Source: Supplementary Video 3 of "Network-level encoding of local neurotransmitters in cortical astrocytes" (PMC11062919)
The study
The authors image calcium in astrocytes of mouse visual cortex (V1) by two-photon microscopy, mainly in acute brain slices, and test how they respond to GABA and glutamate.

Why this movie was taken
It is an example of GABA released at one small spot on a single astrocyte. Astrocytes express the virally delivered calcium sensor cyto-GCaMP6f (brighter when calcium rises). The slice is bathed in RuBi-GABA (300 µM), a caged GABA freed by a second laser (ten 100 ms pulses, 100 ms apart), and in TTX to block action potentials. Left: raw fluorescence. Right: the same field with calcium events detected by AQuA software overlaid; each colour is one event, not a calcium level. The recording lasts about 5 min, with uncaging planned at 2.5 min. The white arrow (uncaging site) and the word GABA appear once GABA has been uncaged. Images were taken at 1.4 Hz, every two frames combined, so movie frames are about 1.4 s apart. No clock is printed. Scale bar 20 µm.

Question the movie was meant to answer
Does astrocyte calcium activity change after local GABA release, and if so, when, where and for how long?

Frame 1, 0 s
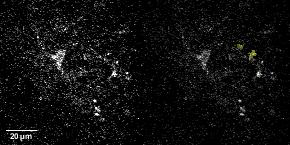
A single cortical astrocyte is sitting at rest in the slice, with calcium low in its cell body and brief, local activity in its arbor. Cyto-GCaMP6f shows a dim triangular soma about 10 µm across, tapering into major branches; the finest processes, which in cortical astrocytes fill the surrounding neuropil and wrap synapses, are too thin and dim to resolve here. AQuA marks two small patches of activity, roughly 20-30 µm from the soma, while the soma itself has no event. Other bright spots along the processes carry no event label, so they may be thicker or sensor-rich segments rather than calcium rises.

From other work, astrocytes sense GABA through Gi/o-coupled GABA-B receptors, which can release calcium from the ER via IP3 receptors, and through GABA transporters, whose sodium entry can also shift calcium. Even unstimulated, processes produce spontaneous microdomain events, probably what is seen here. TTX makes spiking neurons an unlikely driver, though spike-independent transmitter release can persist.

GABA is still caged, so this is baseline. The experiment will ask whether a brief, point-like pulse changes this activity, and whether any response stays near the release site or spreads through the cell.

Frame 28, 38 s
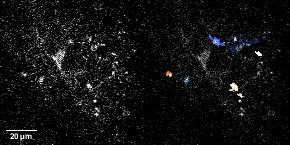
Before any GABA is released, the astrocyte is already generating calcium events at scattered, changing sites in its arbor, while its soma stays out of them. A patch of fine processes about 14 µm across, just beyond the soma, is active at 6 s, quiet by 13 s and active again from 27 s, with a small remnant at 38 s. This looks like a territory that recovers and fires again, probably through local ER release via IP3 receptors, with calcium entry another possibility.

Activity is uneven in time: most moments hold only one to three events, but at 38 s seven or eight sites are active. One pair may be linked: an elongated event along a process near the soma starts at 37 s, and by 38 s the adjoining arbor farther out carries faint label, so calcium there may be moving outward. The remaining sites are separated by quiet arbor, so they look like coincident local events rather than one cell-wide wave. Such spontaneous clustering means a GABA response must exceed this fluctuating baseline.

Some of the bright distal spots I read as static do carry event labels at 6 and 20 s, so they are at least intermittently active.

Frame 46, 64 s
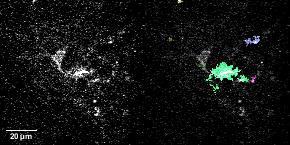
Without any GABA released, the astrocyte produces its largest event so far by area: calcium rises along a main branch and the fine processes around it, over about 28 µm. This territory carries no label at 61 s, is labelled at 62 s and is bright in raw GCaMP6f by 64 s, so it rises within two or three frame steps. Most of the soma stays out, but its base, where the branch emerges, has been active at 54-57 s, fades at 59 s and is active again at 61-62 s, as the branch ignites. Farther out, a strand at the branch's distal end has been bright in raw GCaMP6f since about 51 s without a label. The branch therefore fires between two already active neighbours, either of which may have primed it; probably ER release spreads between neighbouring IP3 receptors and then stops.

Earlier, the elongated event near the soma spreads outward. It starts at 37 s, the adjoining arbor fills at 38-40 s to make one territory about 33 µm long, and the inner part is gone by 42 s while the outer part lasts until about 47 s. That order fits short-range propagation away from the soma.

A single large event after uncaging would therefore be weak evidence for a GABA response.

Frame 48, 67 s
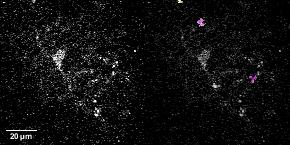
The astrocyte clears the large branch calcium rise within about 3 s, without recruiting more than the base of its cell body. In raw GCaMP6f the branch is bright at 64 s, still bright but patchier at 65 s and a faint strand by 67 s, when its event label is gone. The label was present only from 62 to 65 s, so the whole event lasted about 4-6 s. Its edges, including the thin side branch, no longer advance at 65 s, so spread had stopped before the centre recovered.

Probably IP3 receptors close while SERCA pumps refill the ER and plasma-membrane transporters extrude the rest; GCaMP6f is fast enough that this decline should mostly reflect calcium itself.

Other sites keep their own timing: a spot beyond the branch outlasts the main event, a distal process turns off by 67 s, and a new patch about 20 µm from the soma, on its opposite side, starts at 65 s. Another small patch appears at 67 s next to the side branch that has just gone quiet. Baseline activity therefore continues after a large event, still without released GABA.

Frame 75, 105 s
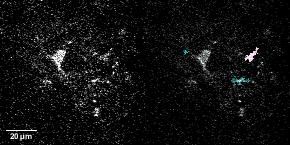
The astrocyte's main branch fires again, and its soma then joins the spontaneous activity, with GABA still caged. At 80-83 s the stretch that fired at 62-65 s lights up again over about 21 µm and just as brightly in raw GCaMP6f; part of it fires once more, more weakly, at 94-99 s. A territory re-excitable about every 15-18 s suggests ER stores refilling and IP3 receptors recovering on that scale.

The soma carries an event from 89 to 100 s, strongest at 93-96 s. Raw GCaMP6f there creeps up from about 76-81 s and is still above its earlier level at 105 s, so the somatic rise is slow and outlasts its label. Its large volume relative to membrane may make calcium slower to clear than in thin processes.

Activity also comes in bouts. Several arbor sites are active at 74 s, only the main branch at 80-83 s, and patches 20-27 µm from the soma on opposite sides at 90-92 s. The soma's label precedes most of those patches by a frame step or two, and unlabelled arbor separates them, so a shared trigger, unseen spread or coincidence all remain possible. One distal territory is active at 74 s, partly again at 92 s, and as a 14 µm strand at 105 s.

A large branch event, a somatic event or a bout after uncaging would therefore not by itself show a GABA response.

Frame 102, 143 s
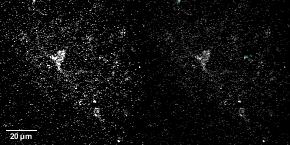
With GABA still caged, the astrocyte goes through another bout of spontaneous calcium activity in its arbor and then falls nearly quiet. The 14 µm distal strand labelled at 105 s is brighter in raw GCaMP6f at 110 s and unlabelled by 117 s. Meanwhile activity shifts to processes within a few micrometres of the soma: small patches at 117 s enlarge by 125 s, shrink by 130 s and are gone by 136 s. This roughly 13-19 s event outlasts the branch event at 64 s, probably because ER release was sustained or neighbouring sites fired in turn. A stretch of main branch just beyond the soma base joins at 130 s, yet the soma carries no event. Calcium released in nearby processes therefore does not necessarily recruit the soma.

At 136-143 s only one or two small, faint sites remain, possibly because stores and IP3 receptors are recovering, or by chance. Uncaging is planned for about 150 s, so activity resuming from this lull could be the next spontaneous bout; the fairer comparison is with the whole baseline.

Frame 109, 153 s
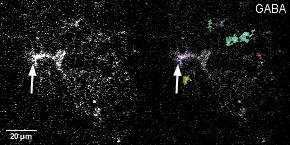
The astrocyte's calcium has now risen in the process beneath the uncaging site, the first plausible local response to GABA. The process is at its resting level at 150 s, when the GABA label is already on. At 151 s raw GCaMP6f first rises at the tip beneath the site, beyond anything seen there in baseline, while the process nearer the soma is unchanged and no event is labelled. At 153 s the process is bright over about 14 µm, almost to the soma, which carries no event. Calcium therefore moves from the site toward the soma. The delay, one or two frame steps, suits GABA-B signalling through Gi/o and IP3-receptor release from the ER; in prefrontal astrocytes, emptying the ER abolishes most of the GABA-B calcium rise (PMC12257579). Transporter-driven sodium entry or a direct laser effect could contribute.

The other activity is harder to credit to GABA. The lull had already broken: a 14 µm territory beside the soma fires at 144-147 s, before the label. The large strand about 45 µm from the site is faintly active at 147 s, also before it. A small patch 11 µm from the site and another about 30 µm away appear by 150 s; GABA spread or spontaneous firing could explain both.

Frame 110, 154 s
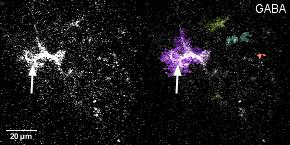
The astrocyte's response grows in a single frame step from the process at the uncaging site into a regional calcium rise that begins to enter the soma. The labelled territory widens from about 14 µm to about 33 µm, taking in fine processes on all sides of the site and a thin branch that was dark at 153 s. The process joining site and soma is now brightest. Within the soma, the side facing that process has brightened while the far side has not, and the branch leaving the soma's far side stays unlabelled.

Calcium thus rose first at the site, then along the process, then in the near side of the soma and the outlying processes, with edges advancing roughly 7-12 µm/s in this step. That suits regenerative ER release between neighbouring IP3 receptors, although diffusing GABA could activate the outer processes separately.

The rise already covers nearly twice the area of the largest baseline event and starts at the site, which strengthens the case for a GABA response; a direct laser effect remains possible. Beyond it, the distant strand fades and a patch about 20 µm past the soma appears, with no visible link to the main event.

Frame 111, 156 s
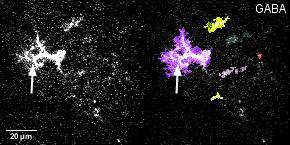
The astrocyte's response now strengthens in place more than it spreads. The labelled territory stays about 33-37 µm across, with outer edges moving little after the rapid advance of the previous step, while GCaMP6f brightens inside it, including the fine processes and the thin branch away from the soma. Release probably continues within recruited processes, while at the edge IP3 or GABA is too low to recruit more.

The soma is the main exception: its far side, still at rest at 154 s, now lights up, so calcium fills it from the side of the bright connecting process. The rise also reaches the soma's opposite taper and the first few micrometres of the branch beyond it. Farther along, that branch stays at its resting level and carries no event.

Elsewhere, two patches faint at 154 s intensify, and a strand about 17 µm long appears beyond the soma. All lie roughly 33-36 µm from the uncaging site, across unlabelled arbor. Dilute GABA, unseen signalling or another spontaneous bout could explain them; the older, more distant strand keeps fading.

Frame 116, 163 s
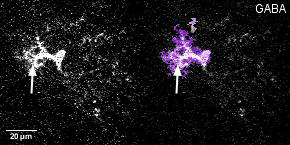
The astrocyte's response peaks at about 157-158 s and then starts a slow, uneven recovery. The soma fills brightest then, a few seconds after calcium first rose at the site. By 163 s it has dimmed and the fine processes have faded further, while the thick process joining them stays bright. Much of that process is at the display's ceiling, so an early decline there could be hidden. Fine processes probably clear faster because they have more membrane and pumps per volume; release may also continue in the thick process.

At about 10 s, the response has already outlasted the 64 s branch event, though not every baseline event. Its territory stays about 33-37 µm across, with only a few micrometres gained at the thin branch's tip, and the branch beyond the soma remains unlabelled.

The remote events behave differently: all have lost their labels by 160 s, while the main response persists. That suggests separate, shorter releases, whether spontaneous or triggered by dilute GABA. A new patch at 163 s, about 24 µm from the site near that tip, could be either.

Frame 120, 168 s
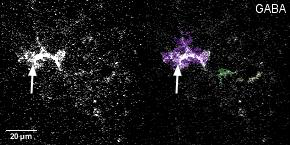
The astrocyte is now clearing its calcium response from the outside in, about 15 s after calcium first rose at the uncaging site. The fine processes beyond the site and along the thin branch fade first, so the labelled territory shrinks from about 35 to 24 µm across that axis. Along the axis joining site and soma it barely shortens. The soma dims and turns patchy while the thick process stays bright, which supports slower clearance or continued ER release there. This duration now falls within the 13-19 s of the longest baseline event, so breadth and origin still distinguish this response better than persistence.

Beyond the soma, a 12 µm patch fires abruptly at 167 s, about 17 µm from the soma, and is already weaker at 168 s, when a strand lights up farther out. The intervening branch carries no label, so outward spread from the soma is unproven; sequential local firing, dilute GABA or spontaneous activity also fit. The patch near the thin branch's tip is gone by 166 s, again briefer than the main response.

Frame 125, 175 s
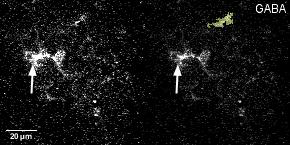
The astrocyte's labelled response at the uncaging site ends after about 21 s, slightly beyond the longest sampled baseline event. The soma loses its label over 170-171 s, while the process beneath the site keeps its own until 174 s. This weakens my earlier idea that somatic volume makes the soma slow to clear; prolonged ER release at the site probably matters more. At 175 s the label is gone but raw GCaMP6f beneath the site is still about six times its level before uncaging, so AQuA's endpoint does not mean recovery.

Recovery is not purely outside-in: a small patch about 18 µm from the site, along the thin branch, intensifies at 170 s and fades by 174 s, suggesting late local release.

Beyond the soma, the remote strand peaks at 171 s, with brightness shifting to its inner segment by 173 s. That argues against spread outward from the soma. A process about 40 µm from the site fires at 175 s after only a faint rise, either spontaneously or as a delayed remote response.

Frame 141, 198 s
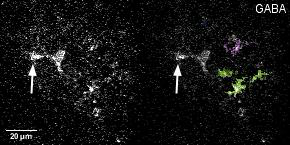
The astrocyte returns to scattered calcium events across its arbor while the uncaging-site process recovers slowly. A small patch beside that process fires again at 180 s and is nearly gone by 183 s. GCaMP6f in the process dims mainly after 183 s, but near the site it still exceeds its pre-uncaging level at 198 s, suggesting residual release or slow clearance. The soma carries no event.

Elsewhere, several patches at 180-183 s give way to one at 187 s, then about eight at 191 s. By 198 s, about 45 s after the first rise, a territory roughly 34 µm wide beyond the soma is active in three parts separated by unlabelled arbor. It was largely unlabelled at 194 s but lies between or beside areas active at 191-194 s, so neighbouring sites may prime one another.

The pulse of free GABA has probably been diluted or taken up, so any GABA effect here would need lasting intracellular signalling. The density and breadth hint at this, but baseline bouts keep chance plausible.

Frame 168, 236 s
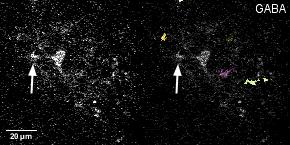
About 50-80 s after its first rise, the astrocyte keeps producing local calcium events across its arbor without another cell-wide or somatic response. The process at the uncaging site has not recovered. Raw GCaMP6f beneath the site declines smoothly, from about 4.7 times its level before uncaging at 198 s to about 3.5 times at 236 s, while the process nearer the soma is almost back to rest. AQuA labels the site at 204-209 s and 218-230 s, but raw fluorescence does not rise with those labels. They therefore do not show renewed ER release; they may reflect noise on a slowly falling signal. A lasting local calcium elevation would explain the brightness, and so would laser injury or a local change in the sensor or membrane.

Beyond the soma, the broad territory active at 198 s is quiet by 204 s, while a neighbouring ring-shaped territory intensifies and extends to about 23 µm. Part of the ring fires again at 224 s, and the part of the 198 s territory nearest the soma at 236 s, consistent with stores and IP3 receptors recovering.

Most moments hold three to five events, above the usual baseline but no more than its bouts. Lasting GABA-triggered signalling could sustain this, but spontaneous fluctuation remains possible.

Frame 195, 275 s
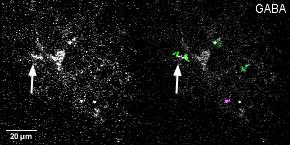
The process at the uncaging site remains brighter than before GABA, about 90-120 s after its first rise, without recruiting the soma again. Raw GCaMP6f beneath the site has levelled off at about 3.3 times its earlier level, a plateau rather than a return to rest. AQuA labels the site at 254-261 s and from 269 s onward, with a gap between; by 275 s the label spans about 11 µm. Raw fluorescence rises only about 13% with these labels, less than in most events elsewhere, so they are at most weak fluctuations on the plateau. Lasting calcium signalling at the site or laser injury could hold it there.

Elsewhere, the most sustained event is a territory about 12 µm wide, some 16 µm from the soma, labelled from 239 to 254 s. About seven sites are active at 243 s, similar to baseline bouts, and only two or three at 269 s. Two territories about 12 µm wide, 25-30 µm from the soma, fire at 252-256 s; the nearer one shows weaker activity from 262 s and brightens again at 275 s. A short process just beside the soma brightens in raw GCaMP6f from 267 s, several seconds before it is labelled. The arbor therefore still fluctuates and repeatedly fires, while what is lasting at the site is raised brightness.

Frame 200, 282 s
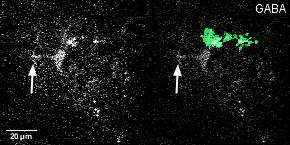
The astrocyte now activates a large stretch of arbor beside the soma, away from the uncaging site, about 125-130 s after its first response. A short process there, bright in raw GCaMP6f since 267 s, is labelled as a 6 µm patch at 275 s that doubles in width within one frame step. By 276 s a separate focus about 17 µm farther out is also active. Over the next 5-6 s both areas strengthen and the gap between them fills, leaving a nearly continuous strip about 38 µm long. This looks less like one wave than like separate ER-release sites merging, probably as calcium or IP3 recruits the processes between them. Its inner focus overlaps the territory active at 239-254 s, so a recovered site seems to have fired again, now over more arbor. The soma, only micrometres away, carries no event.

Meanwhile the process at the uncaging site loses its label stepwise, from 277 s to 280 s, yet stays at its raised brightness; other sites fade by 277 s. The strip is as long as the earlier response but covers only about half its area and leaves the soma out, so span alone is weak evidence for GABA; timing, origin and somatic recruitment matter more. A delayed cell-wide effect or spontaneous firing could explain it.

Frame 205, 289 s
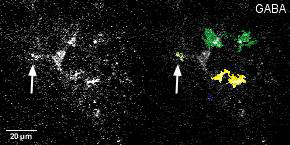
The astrocyte's activity shifts to another part of its arbor as the large event beside the soma recovers. The 38 µm strip peaks around 283-284 s, then dims. Its connecting stretch is almost unlabelled by 289 s, leaving the two original foci. This supports separate release sites that briefly recruited the thinner processes between them, probably as calcium clearance overtakes ER release.

On the soma's opposite side, the main-branch territory that fired before uncaging, at 64 s, fires again: about 23 µm gains label in one frame step at 284 s and strengthens by 286 s. In raw GCaMP6f the outer segment first brightens at 280 s and rises strongly from 284 s, while the inner segment brightens only at about 289 s. That argues against spread outward from the soma, which still carries no event. A tiny patch beside the soma at 283 s may have primed it, or simply coincided. Since this branch also fired without GABA, its return needs no GABA effect.

The uncaging-site process is labelled again, from a faint spot at 286 s to about 5-6 µm by 289 s, but its raw brightness changes little from its plateau of about three times the earlier level. This is weak evidence for renewed release there.

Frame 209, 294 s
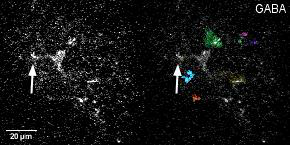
The astrocyte is now clearing its two large calcium events at different rates, while small release sites start elsewhere in its arbor. In the strip beside the soma, the outer focus shrinks to a remnant by 294 s, but the inner one stays active, dimming only then. Its label has lasted about 19 s, close to the 21 s label at the uncaging site, and its raw brightness about 27 s. Label duration therefore does not distinguish the early response; what does is that raw brightness at the uncaging site has stayed raised for over two minutes.

On the soma's opposite side, the inner segment rose last and now fades first, by 293 s, leaving a faint outer segment. That fits weaker, briefly recruited ER release beside a stronger source.

The uncaging-site process loses its label by 292 s without a clear fall in raw GCaMP6f. As a small patch beyond the soma fades, another starts about 9 µm away at 292 s; then an 8 µm patch, about 15 µm from the uncaging site, rises over 293-294 s. Sequential priming is possible, but unlabelled arbor separates them. The soma still carries no clear event, so late activity remains local, and spontaneous firing could explain it as well as lasting GABA signalling.

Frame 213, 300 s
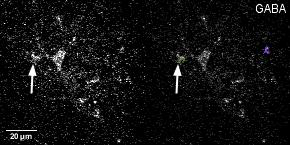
The astrocyte's large late events finish, leaving small independent releases, while the process at the uncaging site is still brighter than before GABA. The last focus of the strip beside the soma loses its label by 296 s, after about 20 s, and the territory on the opposite side ends at the same step. The patch near the uncaging site weakens at 297 s and is gone by 299 s, probably as clearance overtakes ER release.

Farther out, a small patch grows into a 9-10 µm strand at 296-297 s and fades by 299 s. Another patch then appears about 10 µm beyond it, suggesting local priming or coincidence.

The uncaging-site process is faintly labelled again over about 5 µm at 299-300 s, nearly 150 s after its first rise, while the soma stays out. Raw GCaMP6f beneath the site is still about three times its level before uncaging. It has fallen there slowly, without clear new peaks, so the lasting change is a raised plateau more than repeated firing. A prolonged local calcium elevation would fit, but so would laser injury. One cell with a fluctuating baseline and no laser-only comparison cannot separate these, nor establish a cell-wide lasting effect.

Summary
This astrocyte generates local calcium events without neuronal spiking, probably when ER stores release calcium through IP3 receptors and pumps then clear it. Before uncaging, scattered arbor sites fired in bouts. One event ran outward over 33 µm (37-47 s), a main branch fired over 28 µm (62-65 s) and again over 21 µm (80-83 s), and the soma had one weak event (89-100 s). The cell was nearly quiet at 136-143 s, but activity had resumed by 144-147 s.

Calcium first rose beneath the uncaging site at 151 s, along the process by 153 s, in the near side of the soma at 154 s and its far side at 156 s. The response spanned about 33-37 µm, peaked at 157-158 s and lost its event label by 175 s. Beyond the soma it reached only the first few micrometres of the far branch, so it was regional rather than cell-wide.

Scattered firing then continued, including a 38 µm strip beside the soma (275-296 s) that left the soma out. At the uncaging site GCaMP6f fell slowly, but was still about three times its earlier level at 300 s.

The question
The movie answers partly. Calcium changes after local GABA release: it rises first at the site within one or two frame steps of the label, travels to the soma and neighbouring processes (151-156 s), and its labelled phase lasts about 21 s. Its timing, origin, somatic recruitment and area, about twice that of any sampled baseline event, make this the clearest response; length and label duration alone do not.

Whether GABA raises activity elsewhere or for minutes stays open. Events start about 1.4 times as often after 180 s as before uncaging, but the busiest baseline half-minute was as active. One cell, without laser-only or receptor-block controls, cannot establish GABA as the cause or settle a lasting effect.

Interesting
The uncaging site stays bright for nearly 150 s. AQuA labels it intermittently, but raw fluorescence shows no rise at 204-230 s and only small ones later, so I read a slowly falling plateau rather than repeated firing. In the paper's glutamate recording, of what looks like the same cell, this spot is already bright before uncaging; if that was filmed later, the change lasted beyond this movie. Prolonged calcium elevation or mild laser injury could explain it. I am confident of the persistence, not the cause. Compare laser without RuBi-GABA, and GABA-B block before versus after uncaging.

The soma joins the early response, but most of its far-side branch does not, and large neighbouring events later leave the soma out. In vivo, somatic activation needs about 23% of the arbor to be active (PMC11649242), so the early response may simply have recruited enough. Confidence is moderate, with one cell in one focal plane. Uncage on different branches with fast volumetric imaging and repeat without IP3R2.

The same territories fire repeatedly: the main branch at 62 and 80 s, weakly at 94-99 s, and again, mostly its outer part, at 284 s. At 276-282 s separate foci merge into one strip, then separate again. Fixed release sites that recover in about 15-20 s could explain both. The repetition and merging are clear; the mechanism is a guess. Image ER and cytosolic calcium together, then deplete stores.

